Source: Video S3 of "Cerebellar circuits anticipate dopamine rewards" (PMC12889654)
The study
The authors train head-fixed mice to push a robotic handle with the right forepaw for a delayed reward (stimulation delivered directly into the brain, or water), and image two cerebellar input pathways, granule cells and climbing fibres, through a cranial window over the right vermis of lobule VI.

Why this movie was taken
It is an example of the raw in vivo two-photon recordings. Left panel, green: granule cells expressing the calcium sensor GCaMP6f (Math1-Cre x ztTA x Ai93 transgenic mouse, 920 nm excitation). Right panel, magenta: Purkinje cell dendrites expressing the red calcium sensor R-CaMP2 from a virus (AAV-L7-6-R-CaMP2, 1064 nm), typically focused about 50-100 µm above the granule cell plane; their calcium signals are used to report climbing fibre input. Both sensors brighten when calcium rises. The panel assignment is inferred from colour and caption. Images were acquired at 30 Hz; playback speed, scale and the behaviour or reward during this clip are not stated, and no clock is printed.

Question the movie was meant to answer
What do the calcium signals in granule cells and in Purkinje dendrites look like, and how do they vary across cells and over time?

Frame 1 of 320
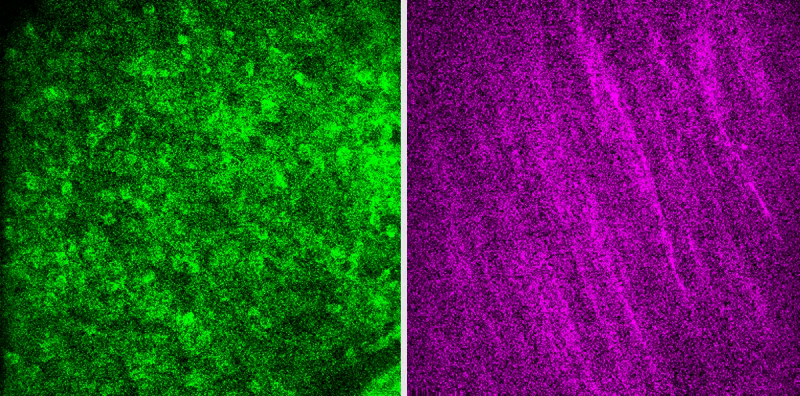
Two input pathways that converge on Purkinje cells are being recorded here in an awake mouse. Granule cells, tiny and densely packed, receive mossy fibre input and send axons up into the molecular layer, where their parallel fibres cross many Purkinje dendrites, each making weak synapses. Each adult Purkinje cell also normally receives one climbing fibre from the inferior olive, whose powerful synapse triggers a complex spike and floods the dendrite with calcium, at roughly one per second in other recordings. GCaMP6f therefore reports granule cell firing, while R-CaMP2 in the dendrites reports mainly climbing fibre input. The movie can show whether each population acts together or cell by cell.

At this moment the granule cell layer holds many small somata of uneven GCaMP6f brightness, some with dimmer centres, probably nuclei that exclude the sensor. Above them, Purkinje dendrites appear as long parallel stripes because each flat, parasagittal arbor is cut nearly edge-on. One long dendrite and a few neighbours stand out from a dim, noisy background. They may be carrying a climbing fibre response or may simply hold more sensor; a single frame cannot separate calcium from expression, so this is only a starting reference.

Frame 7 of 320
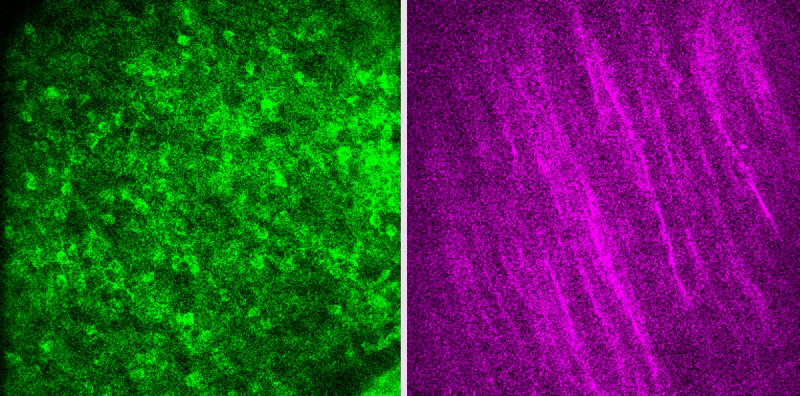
A few neighbouring Purkinje cells have probably just received climbing fibre input. The central dendrites stay fairly dim with small fluctuations, then R-CaMP2 rises within a single frame along much of the visible length of one of them and, less strongly, in adjacent ones. An abrupt rise along so much of a dendrite fits the widespread calcium entry of a complex spike better than scattered parallel fibre input. In other work, electrically coupled olivary neurons often drive neighbouring Purkinje cells together, which could explain the grouping. The rise falls on the last frame, so its decay is still to be seen, and a small focus shift remains possible.

The long dendrite that stood out at the start stays visible throughout, so much of its brightness is probably resting sensor signal rather than one brief response. Granule cells keep nearly the same pattern of bright and dim somata; their clearer outlines mostly reflect lower image noise, with no matching GCaMP6f rise.

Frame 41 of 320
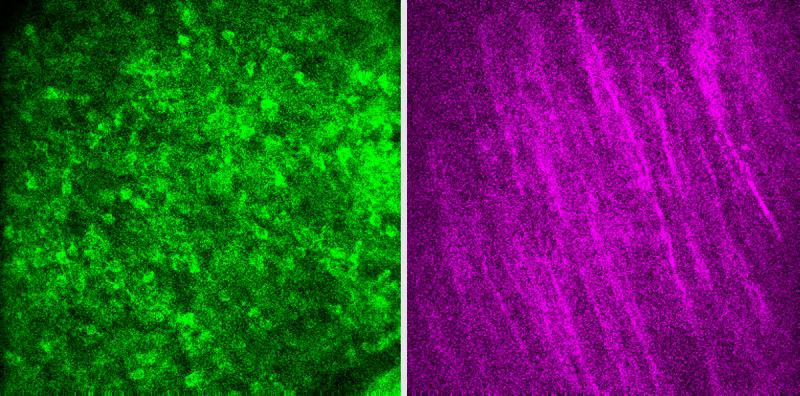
Neighbouring Purkinje cells are now taking turns, as expected if separate small groups of climbing fibres fire at different moments. The R-CaMP2 rise in the central dendrites peaks just after the last view and fades within a few frames. The long dendrite that was always visible then brightens along much of its length, falls back, and brightens again with its immediate neighbour. By the end it has dimmed, while dendrites on its other side are brighter. The earlier note therefore needs refining: this cell has a visible resting signal, but also clear transients on top of it.

Fast, dendrite-wide rises with decay favour complex spikes, and their different timing argues against a focus shift. The time scale is less certain. R-CaMP2 has been modelled with a decay of about 150 ms (PMC11343686), which would last four or five frames at 30 Hz, yet these transients mostly fade in two or three. Each frame probably covers more than 1/30 s, so one transient may sum several complex spikes.

Most granule cells keep their brightness, but two separated somata brighten by about half around frames 9 to 12 and fade over the next several frames, while their surroundings stay constant. They probably fired a short burst, starting just as the central dendrites peaked.

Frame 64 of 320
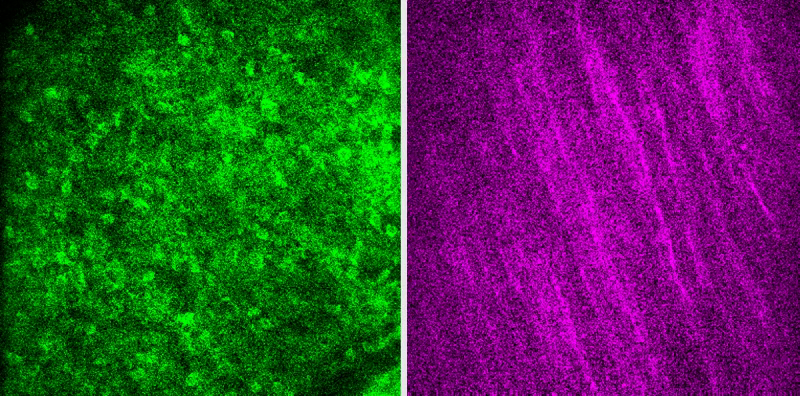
Most of the Purkinje row probably receives one shared climbing fibre volley early in this stretch, before its members separate again. Around frames 42 to 43 R-CaMP2 peaks together in the long mid-field dendrite, the thin one beside it, the edge dendrite and several others on both sides, giving the strongest whole-field rise so far; the central dendrites join only weakly. After it fades, the long dendrite rises near 53 and again at 56, while a different dendrite near the far edge of the row peaks at 53 and the thin one at 60. These later inputs look separately timed.

The tissue shifts at frames 40 to 44, so the mouse probably moved, and a small focus change may add to the volley. Granule cells also brighten then: several separated somata gain about 20 to 50%, whereas their immediate surroundings gain only about 6%. That selectivity favours real firing in some cells, perhaps as mossy fibres carry movement signals. In locomoting mice, granule cells become widely active and Purkinje dendrites more co-active (PMC3411825). Shared movement could therefore drive both pathways at once without one driving the other. The last frame is noisier across the whole field, so faint differences in it mean little.

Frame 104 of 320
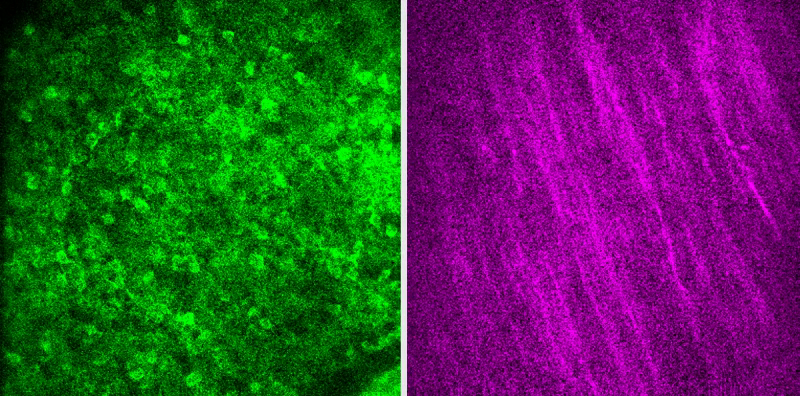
Neighbouring Purkinje cells now probably share a climbing fibre input, then most of the row falls quiet before the edge cell responds. Around frames 73 to 74 R-CaMP2 rises together in the long mid-field dendrite and several on its far side, with a weaker rise in the thin one beside it, which fades first. From about frame 80 to 103 the long, thin and edge dendrites stay near their lowest level, with only small or isolated events in others. Around the current frame the strongest signal appears in the edge dendrite, bright along much of its length, with a modest rise in a group on the opposite side.

This refines the earlier picture of separate schedules: neighbours can respond together at one moment and apart at another, and climbing fibre input can also lapse across much of the field. Loosely coupled olivary neurons could produce such partial synchrony, and a change in the animal's behaviour could explain the lull, but nothing here reports it.

At frames 74 to 75 two or more granule cell somata brighten by roughly 30 to 40% for about three frames, close to the dendritic volley. Granule cells otherwise keep their pattern, including through the quiet period.

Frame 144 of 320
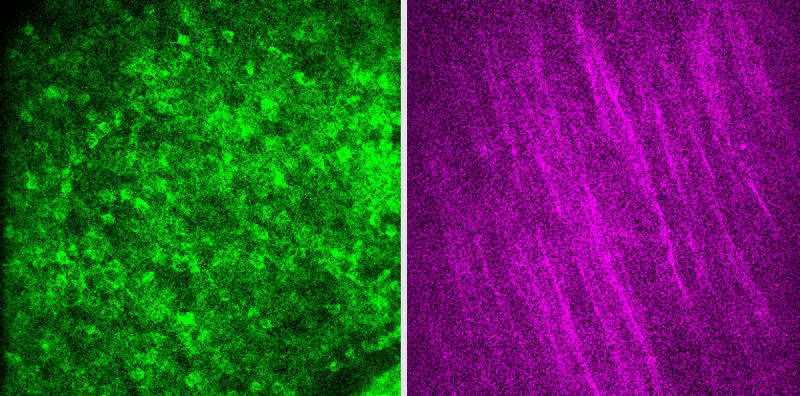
Purkinje cells now probably receive several climbing fibre inputs, each recruiting a different set. After the edge dendrite eases, R-CaMP2 rises in it strongly at frame 118 with a smaller rise in the long mid-field one. The thin neighbour follows at 121 with some central dendrites. A central dendrite then becomes the brightest in the field at 126 to 128, and as it fades the long one peaks at about 131, joined by an upper far-side dendrite while the edge one stays dim. So cells separated by several quieter dendrites can respond together once and not the next time, more like loosely coupled olivary neurons than a fixed group.

The long cell's last response fills a wide band, probably because calcium also lights up its finer branches. It falls sharply within about six frames, plausible for calcium clearance plus sensor decay, and most dendrites near it then stay low.

A few granule cells are active as well. One soma deep in the layer nearly doubles its GCaMP6f signal near frame 109 and again near 143, while its surroundings stay flat and the dendrites give no matching volley. Others brighten at 129 to 131 and 137 to 139, when the tissue also shifts, so firing during movement is likely but some focus change could contribute.

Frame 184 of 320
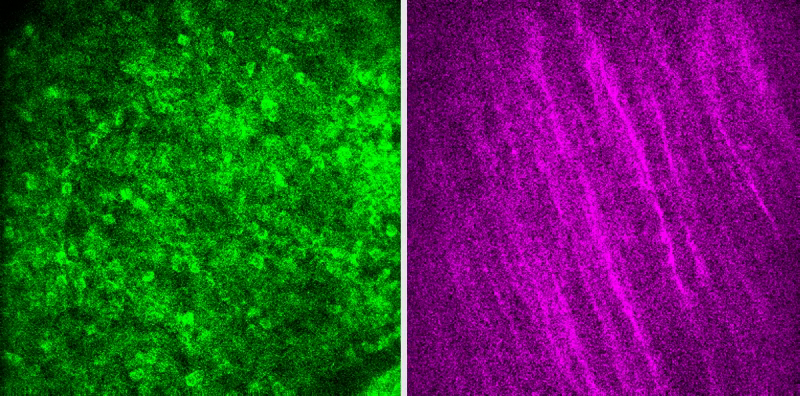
Two Purkinje cells a few dendrites apart now receive climbing fibre input sometimes in turn and sometimes together. R-CaMP2 first strengthens in the long mid-field dendrite at 155, with the edge one bright from 155 to 158. Around 169 the long, thin, edge and several other dendrites rise together. The edge one then peaks alone near 178 while the long one is dim. At the end the long dendrite is bright once more, now with its thin neighbour and a group on its other side, as the edge one falls. This fits loosely coupled olivary neurons, whose grouping changes from one volley to the next. Large peaks in one cell are about 10 to 20 frames apart.

Granule cells are more active than before. Several separated somata brighten by about 50 to 70% around frames 162 to 165, and an overlapping set, one by about 80%, around 169 to 171, when the shared dendritic response occurs. Their surroundings change by only a few percent, which favours real firing. The tissue shifts during both episodes, so movement-related mossy fibre input is a likely cause, with some focus change possible. Two further somata flare together at 158 to 160. Two adjacent granule cells also look slightly brighter at the end, but that change is small.

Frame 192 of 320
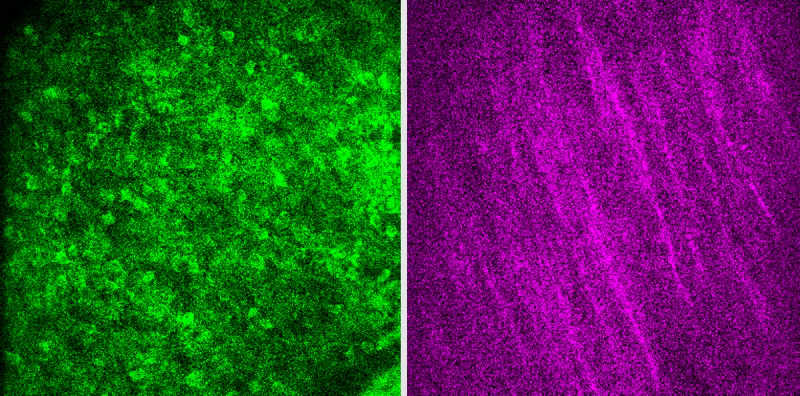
The Purkinje cells are now mostly recovering from their shared volley, with calcium probably being pumped and buffered out of the dendrites. R-CaMP2 fades along the long mid-field dendrite over the eight frames, and the group on the other side also dims; the thin neighbour fades more unevenly. One dendrite farther along the row runs against this, peaking again around frame 188, so a few cells probably receive a later climbing fibre input. The edge dendrite is briefly clearer partway through, a small change that may be noise. The last frame carries extra grain across the whole field, which exaggerates the loss of contrast.

Of the two adjacent granule cells that looked brighter in the last note, one peaks at about 15% above its usual level near frame 185 and returns within a few frames; the other changes less. A clearer rise, about 25 to 40%, appears in two somata at the dense margin of the layer around 186 to 188 and then fades. Brief bursts driven by mossy fibres are likely, although slight tissue movement near 184 could contribute. Their overlap with the dendritic volley is one coincidence and does not show that the pathways are linked.

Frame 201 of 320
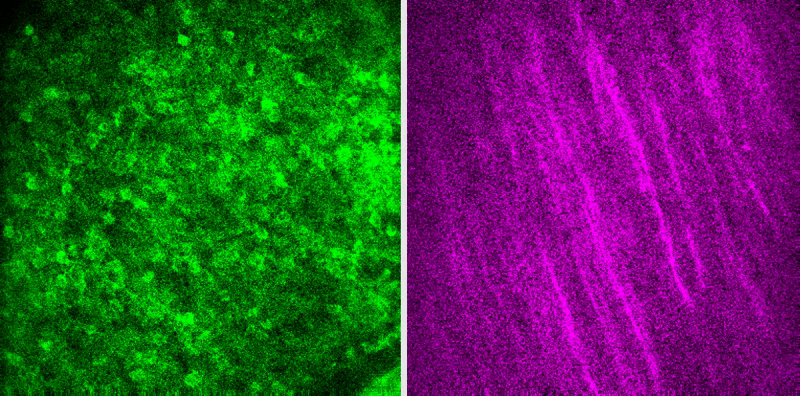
Several neighbouring Purkinje cells have probably just received another shared climbing fibre volley. After staying low or modest for most of this stretch, R-CaMP2 rises within about two frames in the long mid-field dendrite, its thin neighbour and the group on the other side, along much of their visible length. The edge dendrite takes a different course: it brightens slightly earlier and is already dimmer when the others peak. Because the cells change in opposite directions, lower image noise or a uniform focus shift cannot easily explain the volley.

The same combination was bright about 17 frames ago, also as the edge dendrite fell, so I would temper my earlier emphasis on changing groups. These neighbours may share a more strongly coupled set of olivary neurons, perhaps within one cerebellar microzone, although two matches do not establish that.

Granule cells keep their pattern of bright somata, and the two that dimmed earlier show no clear return. This second volley therefore lacks a visible GCaMP6f partner, supporting the view that the earlier overlap was coincidental.

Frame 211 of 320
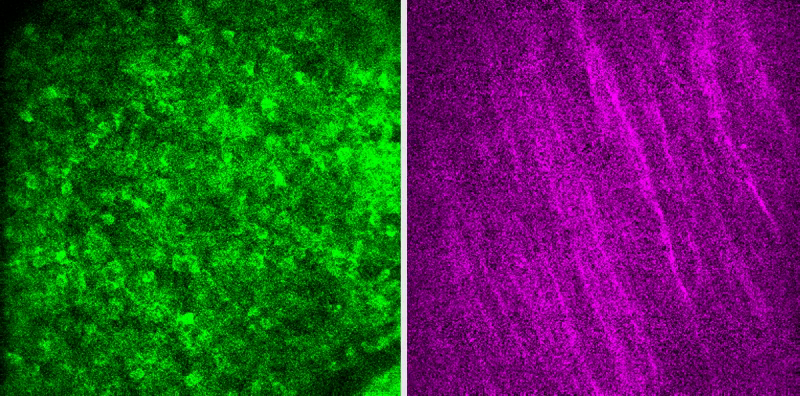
The long mid-field Purkinje cell probably receives a second climbing fibre input soon after the shared volley. Its R-CaMP2 signal eases only slightly, then climbs to a stronger peak about five frames later. The nearest dendrite of the group on the other side joins in and the thin neighbour brightens in part, but a farther member of that group largely keeps fading. The volley is thus repeated by only some of its participants. If each frame covers more than 1/30 s, as the quick decays suggest, this interval need not reflect the fast rhythm of olivary neurons.

As these dendrites dim, the edge dendrite brightens modestly by the current frame. This again suggests separately timed olivary input. The tissue is displaced through most of this stretch, so a focus change could contribute to small differences.

Around frames 206 to 208 two separated granule cells brighten by about 60% for three or four frames, and one of them stays raised to about 210. Their surroundings rise by only a few percent, so these are probably real bursts, close in time to the long dendrite's second peak. Many other bright somata keep their level.

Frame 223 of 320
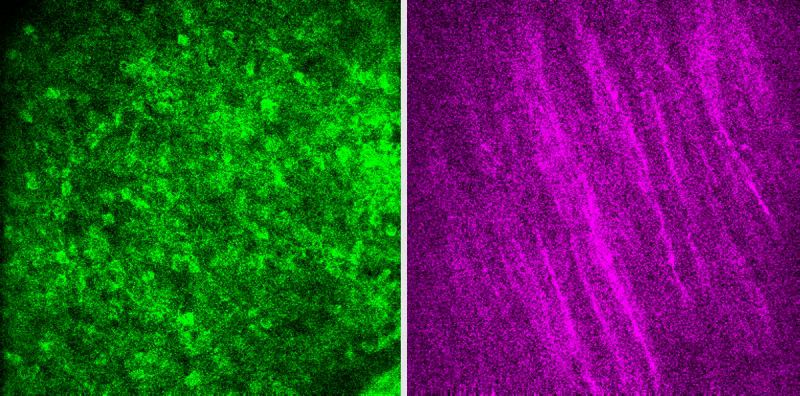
The Purkinje cells on the far side of the long mid-field dendrite now probably receive the strongest climbing fibre input, without that cell leading. R-CaMP2 in one of them rises by about frame 219, holds, then climbs by the current frame into a broad band along much of its length. This stepwise rise could be two closely spaced complex spikes summing, or an adjoining dendrite joining in. A thinner dendrite farther along the row also brightens, while the long dendrite mostly fades and recovers only modestly at the end. The group can therefore respond strongly with little from the long cell, so my suggestion that they share tightly coupled olivary input needs loosening.

The edge dendrite fades, peaks again at frame 221, about ten frames after its last response, and is already falling as the group peaks. This order resembles the two earlier volleys, perhaps reflecting a short olivary delay, but chance remains possible.

Granule cells show no clear GCaMP6f counterpart.

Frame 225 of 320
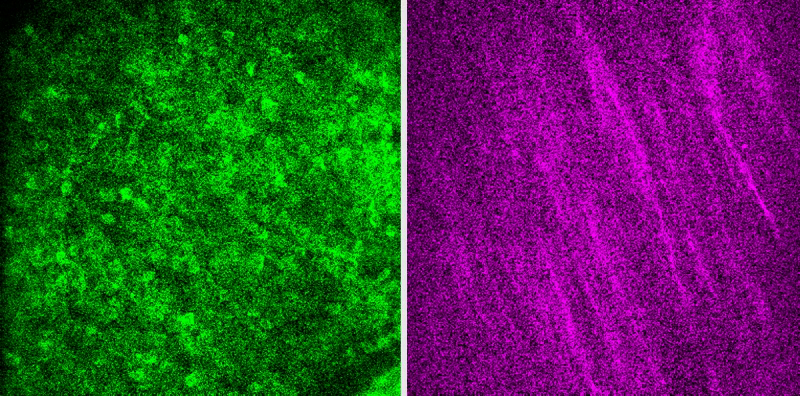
The Purkinje cells on the far side of the long mid-field dendrite may be starting to come down from their strong climbing fibre response, but the current frame cannot show how fast. R-CaMP2 in the broad band eases slightly over one frame and appears mostly lost in the next, while one thinner member of the group still glows along its lower part. No new volley is clear. The long dendrite keeps much of its signal, and the edge dendrite stays visible along its distal stretch.

The last step is too steep for calcium clearance. Grain rises and contrast drops in all dendrites and in granule cell outlines at once, as also happened at frame 193 and at the same regular interval of 32 frames before that. This recurring change belongs to the recorded movie, so the sudden dimming should not be read as recovery of the cells or as a focus shift. One granule cell looks brighter in GCaMP6f even though its neighbours lose contrast, which favours a burst, but a single frame is not enough to establish it.

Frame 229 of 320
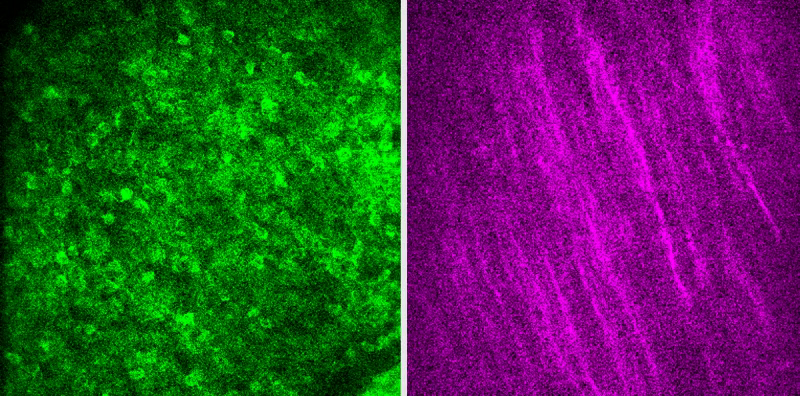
The edge Purkinje cell probably receives another climbing fibre input, and then the long mid-field cell and several far-side cells begin a shared response. R-CaMP2 in the edge dendrite brightens along most of its length at frames 226 to 227 and then weakens. It builds in the long dendrite over the last frames, becoming strongest along its narrow core in the current frame, when a previously faint far-side dendrite also lights up along its upper stretch. This repeats the order seen in earlier volleys, with the edge cell first. The opposite changes favour separately timed inputs, though returning image contrast adds to the early part of the rise.

Far-side signal is already visible again one frame after the previous note, as expected if its loss there was not real clearance.

Granule cells regain their outlines in the same arrangement. One soma that looked brighter before stays clearly brighter than usual, by about a fifth, through the current frame, while its surroundings do not change, so it has probably fired a burst. No shared granule cell response accompanies the dendrites.

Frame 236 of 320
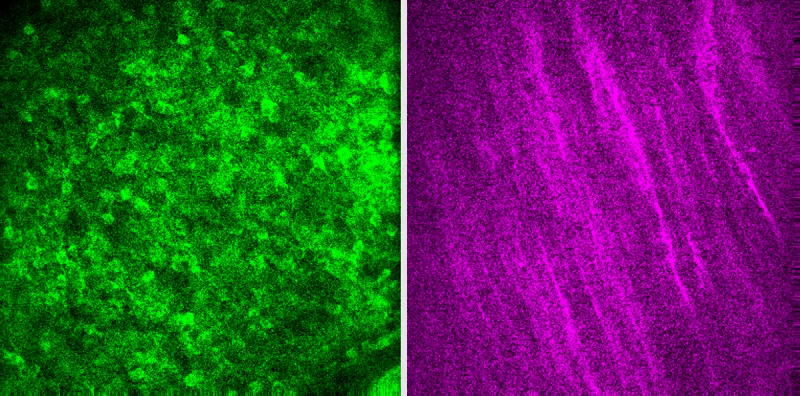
Several Purkinje cells probably receive a shared climbing fibre volley at the end of this stretch, just as the animal appears to move. R-CaMP2 in an upper far-side dendrite rises to its strongest level of this stretch at 235 to 236, with a rise in central dendrites at 235. The long mid-field dendrite recovers into a broader band over the same frames. The edge dendrite, a thin broken line at 233 to 234, brightens along most of its visible length by 236. The edge cell therefore does not lead here. The shared response starting at 229 peaked briefly at 230 in the long and upper far-side dendrites and then faded.

The tissue shifts from about frame 233, with ragged image borders in the last frame, so part of these rises could be a focus change.

Granule cells begin a much wider response. Several separated somata brighten over the last two or three frames, one by about 70%, while their surroundings rise by no more than about 15%. Movement-related mossy fibre input is a likely cause, although softer outlines show that focus also changed slightly. The soma that was bright at 229 loses signal over these frames, so the activity passes to other cells.

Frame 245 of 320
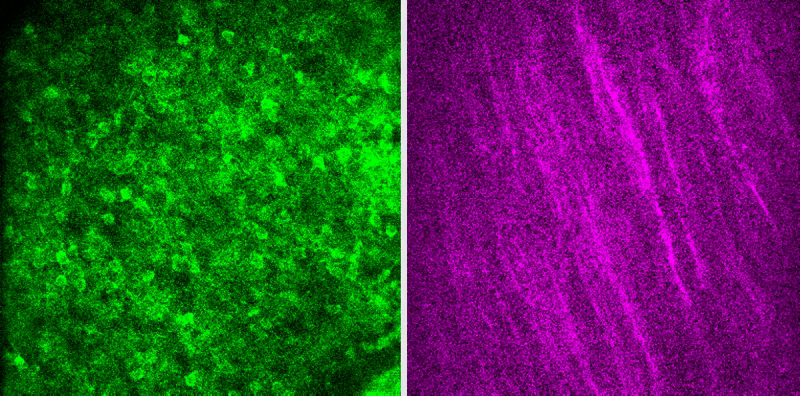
A group of granule cells is now strongly active while the Purkinje cells respond in sequence. Around frames 237 to 243 at least five separated somata hold GCaMP6f well above their usual level; one nearly doubles and stays bright for several frames, another peaks near 237, and one keeps rising to the current frame. Their immediate surroundings change far less, and almost no somata dim in exchange, so sustained firing explains this better than a focus shift alone. The tissue is displaced up to about frame 242, so the mouse was probably moving, and mossy fibres may be carrying that signal.

Meanwhile the edge Purkinje cell probably receives a second climbing fibre input. Its R-CaMP2 signal eases by 238, rises again at 240 to 241 into a broad band, then fades to a thin remnant. As it falls, the thin neighbour of the long mid-field dendrite peaks at 243 and the long dendrite strengthens modestly at 244. The edge cell therefore leads by two or three frames, as in several earlier volleys, though the near-simultaneous rise at 236 shows that the order is not fixed. The granule cell activity outlasts these dendritic responses, so the two pathways do not simply rise and fall together.

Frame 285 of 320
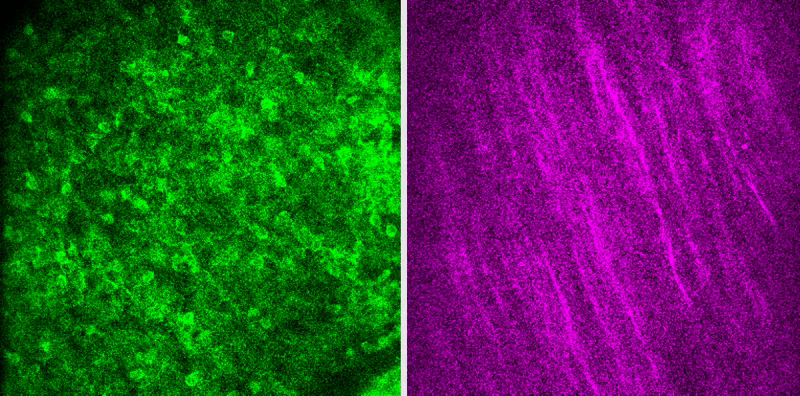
Granule cells reach one of their strongest shared responses early in this stretch, and the Purkinje cells respond together only later. At frames 247 to 250 many separated somata brighten at once in GCaMP6f, several by 55 to 105%, again as the tissue shifts, and all are back near baseline by about 257. A smaller, partly different set, one by about 70%, brightens near 268 during another shift. Dendrites show little at either time, so strong granule cell activity does not require a climbing fibre volley.

R-CaMP2 is low in the long mid-field and edge dendrites around 252 to 258. It strengthens in the long one by 265, and at 272 to 273 both are bright along much of their length, with an upper far-side dendrite following at 275. Those fade, and a second group takes over at 279 to 281: the thin neighbour, a central dendrite and others on the far side. These two volleys come while the image is steady and granule cells are at baseline, which argues against movement as their cause and fits separately timed groups of climbing fibres. By the current frame the central dendrite is easing, a far-side one remains visible along its lower stretch, and the edge dendrite is thin and dim.

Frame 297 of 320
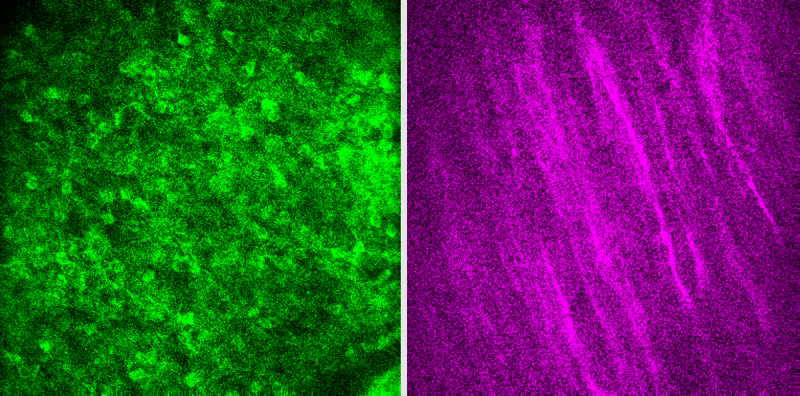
The Purkinje cells probably receive a volley led by the edge cell, then a broader one that recruits most of the row. R-CaMP2 in the edge dendrite emerges by about frame 290 and is bright along much of its length by 292. The long mid-field dendrite peaks at 293 with several far-side ones. All ease at 295, then in the current frame the long dendrite reaches its strongest level of this stretch, joined by an upper far-side dendrite, others lower in that group and the edge cell, while the thin neighbour is only starting to rise.

The edge cell leads the first response by about one frame, too little to interpret, and in the second it peaks no earlier than the others. The two peaks in the long dendrite are four frames apart; one such pair is not evidence of an olivary rhythm.

Granule cell outlines soften as the tissue begins to shift in the current frame, and a few separated somata start to brighten there by about 30%, more than their surroundings. Movement, granule cell firing and the broad climbing fibre volley therefore begin almost together. Shared movement signals could drive both pathways, although some of the dendritic rise may be a focus change.

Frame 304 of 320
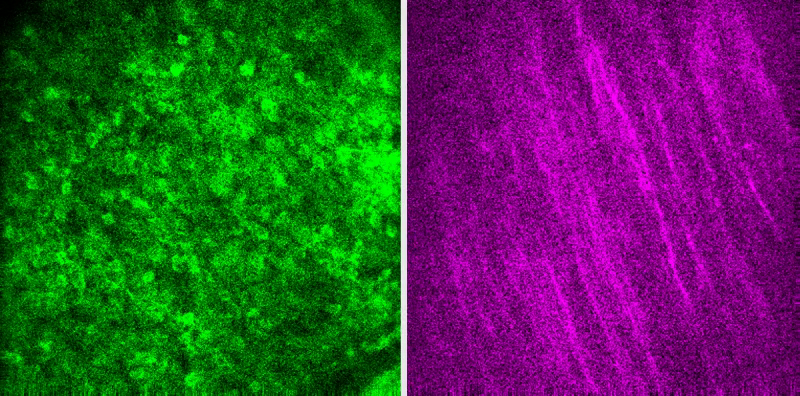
Granule cells are now firing strongly in a changing set as the Purkinje cells recover from their broad climbing fibre volley. One soma that was just starting to brighten at frame 297 doubles by 298, reaches about 130% above baseline by 301 and stays bright. At least three others peak near 299 to 300, by about 75 to 85%, and are fading by the current frame, while two more, including one near the brightest soma, rise only at 303 to 304. These staggered times cannot come from one focus change. The dense patch at the margin also strengthens by about a tenth. The tissue stays displaced throughout, so movement-related mossy fibre input is probable, with some focus contribution to the patch.

Meanwhile R-CaMP2 falls along the long mid-field dendrite and edge dendrite, mostly between frames 298 and 302. The thin neighbour peaks latest, at 299, and fades after them. This progressive decay suggests that the volley at 297 was real calcium entry, less a movement effect than I allowed. The first granule cells rose within about a frame of the volley, so neither pathway clearly leads, and a shared drive from the animal's movement could explain both.

